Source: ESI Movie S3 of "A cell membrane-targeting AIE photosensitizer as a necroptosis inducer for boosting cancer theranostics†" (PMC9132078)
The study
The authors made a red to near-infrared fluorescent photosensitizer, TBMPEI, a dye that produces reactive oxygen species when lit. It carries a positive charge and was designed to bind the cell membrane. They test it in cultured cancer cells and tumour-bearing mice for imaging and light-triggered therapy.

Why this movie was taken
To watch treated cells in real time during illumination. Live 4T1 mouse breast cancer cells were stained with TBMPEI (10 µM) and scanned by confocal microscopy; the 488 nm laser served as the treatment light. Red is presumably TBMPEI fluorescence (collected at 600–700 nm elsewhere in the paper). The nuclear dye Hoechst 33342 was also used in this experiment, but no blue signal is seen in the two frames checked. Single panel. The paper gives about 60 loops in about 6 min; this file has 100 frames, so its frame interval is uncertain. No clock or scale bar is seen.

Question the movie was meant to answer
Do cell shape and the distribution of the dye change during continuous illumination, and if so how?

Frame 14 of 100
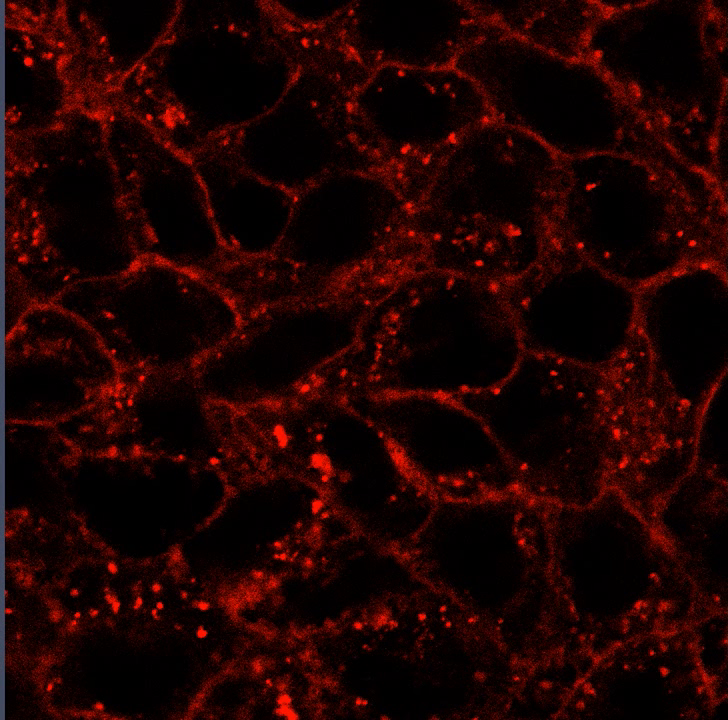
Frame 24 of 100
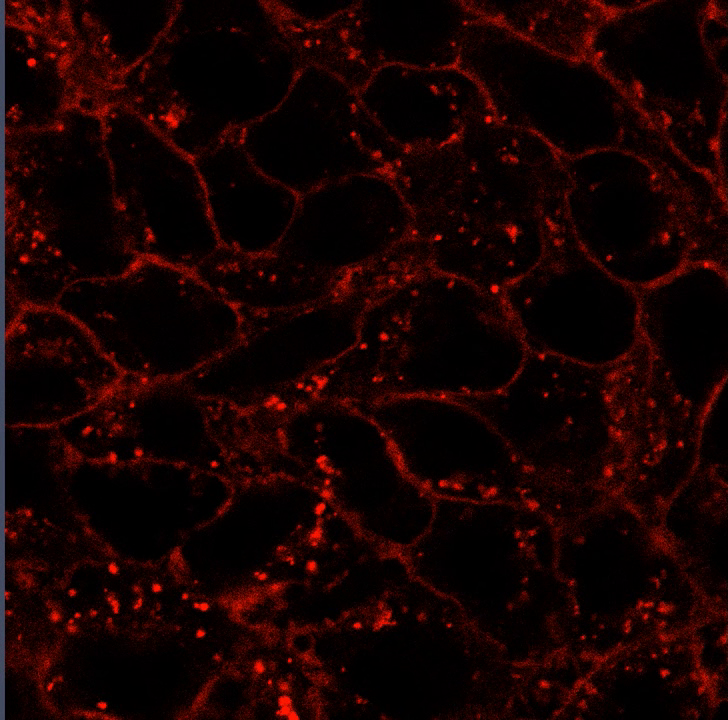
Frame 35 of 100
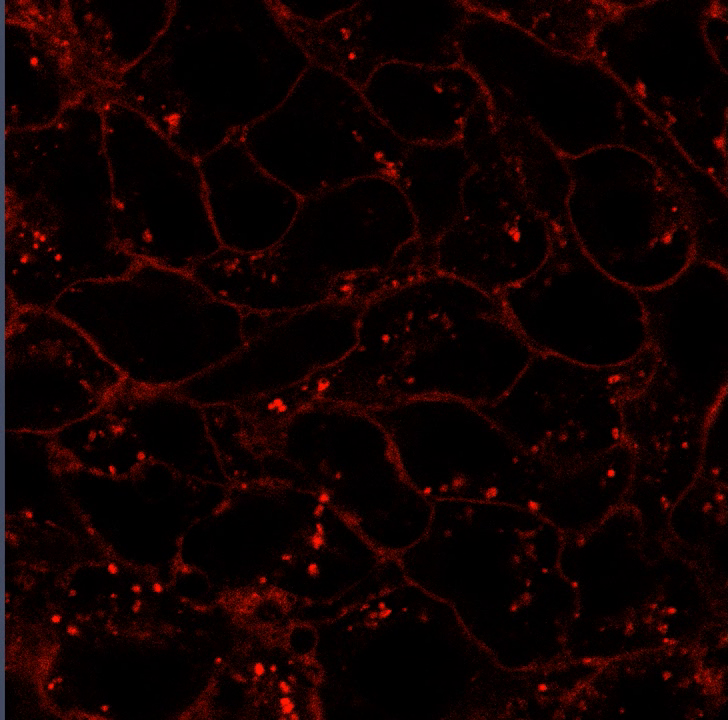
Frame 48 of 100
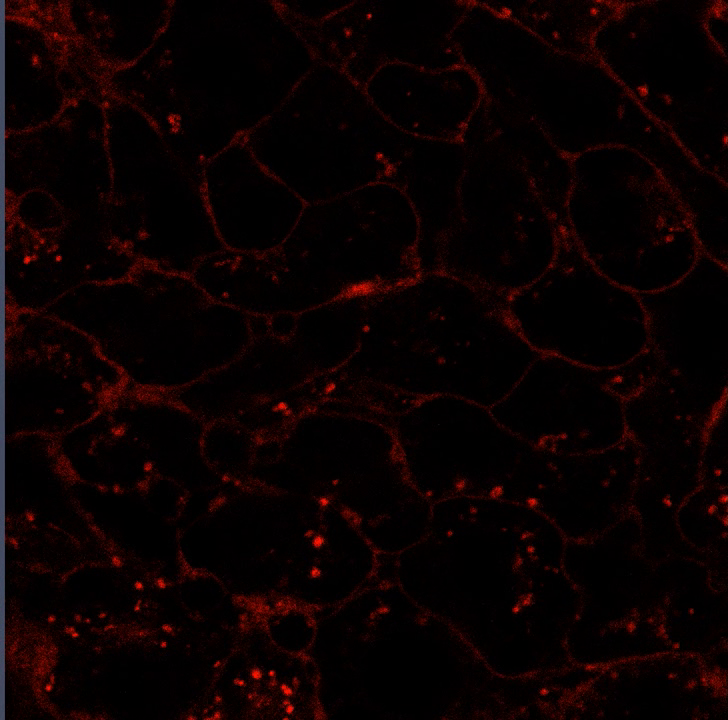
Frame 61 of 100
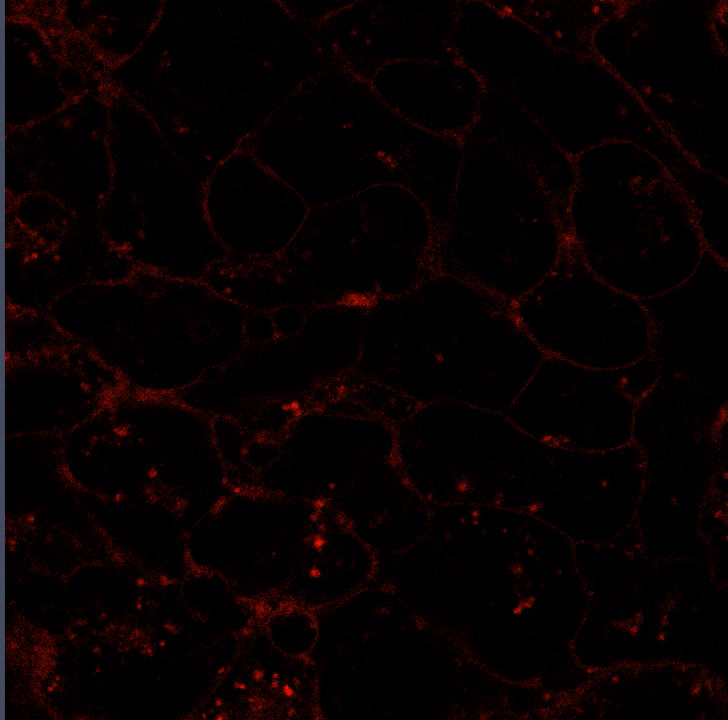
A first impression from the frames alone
A dark compartment enlarges in a step and then holds one size to the end. Seen: a small ring edged with TBMPEI is present by frames 24-26 and a second dark spot lies beside it at frames 35-37. Between frames 40 and 43 the outline becomes one larger, rounder compartment, which hardly changes to frame 100. Inference: stepwise growth followed by a stable size fits two compartments joining (vacuole fusion) better than an actin-controlled bleb, which would usually expand smoothly and retract. Two lobes of one compartment meeting in the section could look alike.

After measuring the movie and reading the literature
Two bubble-like compartments merge in light-treated cancer cells
In cancer cells being damaged by a light-activated dye, two neighbouring dark compartments lose the wall between them within one or two frames and round up into one; it was seen once, in one focal plane, and resembles a familiar event.

What cannot be tested comes first: calling this vacuole fusion needs a z-stack, a fluid tracer and markers, and the file has none. What is seen is one joining, in one of three touching pairs, in one field.

Light-activated TBMPEI injures these 4T1 cells during the scan. In dye-rich cytoplasm at the bottom of the field a round dark compartment (A) opens at frames 18-20 and grows smoothly, from 182 px2 in section at frame 22 to 577 at frame 38. A second, speckled compartment (B) is clear by frames 34-36. A wall about twice as bright as A's far wall separates them until frame 38, weakens at 39 and is at about lumen level at 40, while the far wall is unchanged. The outline is bent at frames 40-41 and rounds by 42-46. Joined area, about 1120 px2, is close to A plus B (about 1110-1195). There is no whole-field jump, lateral drift is small and no frozen video blocks lie there. DIC of the same field shows a smooth patch widening there, with soft edges.

Two parts of the description fail. Growth was gradual before the step. Size afterwards is not constant: it rises about 30% by frame 75, part of it at an abrupt change of section at frames 55-57.

That change is also the strongest evidence against my reading. Elsewhere, at frames 56-57, one ring turned into two adjoining outlines, so a shift of plane can change how many compartments appear. Frames 39-41 have no such field-wide change, but a local tilt or a lobed compartment is not excluded. The other two touching pairs kept their walls or faded slowly, so contact alone does not lead to joining.

I put continuity of the lumens in this plane at about 0.85, and joining of two closed compartments at about 0.55. Vacuole, bleb or junctional pocket is undecided; fusion versus tearing, and light as the cause, are untested. The reader's argument against a bleb is weak, since growth was in fact smooth.

The paper reports swelling, membrane rupture and nuclear change, but no joining compartments in the passages read, Fig. 4 or Figs S13-S25. Fig. S14 shows a small ring in a staining image, so rings alone may not need treatment light. The nearest known result is macropinosome coalescence in methuosis (PMC3118192), followed by giant vacuoles after actin loss; photodynamic vacuolation is reviewed. Only the setting is new. Low interest.

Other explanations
1) One lobed compartment, or a change of local plane that makes two outlines look like one (about 0.35). For: nuclei and rings drift through the section, and at f56-57 such a change turned one outline at Q into two. Against: no whole-field step at f39-41, wall lost fast and followed by rounding. Not excluded without a z-stack. 
2) Merging plasma-membrane blebs, or dilated pockets at cell junctions open to medium (about 0.4 for identity). For: rings lie near cell contacts, dye is a plasma-membrane dye, paper reports swelling and membrane rupture. Against: A's left side and B are surrounded by dye-rich cytoplasm. The reader's argument that a bleb would retract is weak (established knowledge: blebs of dying cells need not retract). 
3) Septum torn by photodamage rather than fused: looks the same; untested. 
4) Bleaching, lateral drift, whole-field focus jump or codec artefact at f39-41 (<0.05): tested, checks.

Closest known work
Nearest: PMC3118192 (opened): in MIPP-treated glioblastoma cells nascent macropinosomes coalesce in time-lapse and keep enlarging by occasional fusion. Same: joining plus slower enlargement in non-apoptotic death. Differs: chemical inducer, fluid tracer and markers, no light. 
PMC11542918 (opened): vacuoles in detached, actin-disrupted MCF-10A cells merge into one giant vacuole over hours; needs PI(3)P. 
PMC13371473 (opened): review tying photodynamic therapy to single-membrane vacuolation; the passages found describe no live fusion. 
PMC8616321 (opened): phototoxic acridine dye; no vacuole fusion found by search words. 
PMC2998430 (opened): parasite vacuoles, fusion and also close contact without fusion. 
PMC9944300 (abstract opening only): inverse-bleb model of giant vacuoles. 
Left as new: only the setting, a membrane photosensitizer under live illumination, from one unmarked event.

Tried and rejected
Simple lumen thresholds leaked into dark neighbouring cytoplasm; replaced by polar edges. B's polar area was unstable, so a local threshold was used. The tile scan did not rank f39-40 among its top events, so it is no independent support. Later growth cannot be taken as swelling, because part of it falls at the f55-57 section change. Volume or membrane conservation not claimed: z shape and pixel size unknown. Searched for a second joining in the touching pairs P and Q: none. Pair contrast uses a fixed line, so Q and P values after drift are approximate.

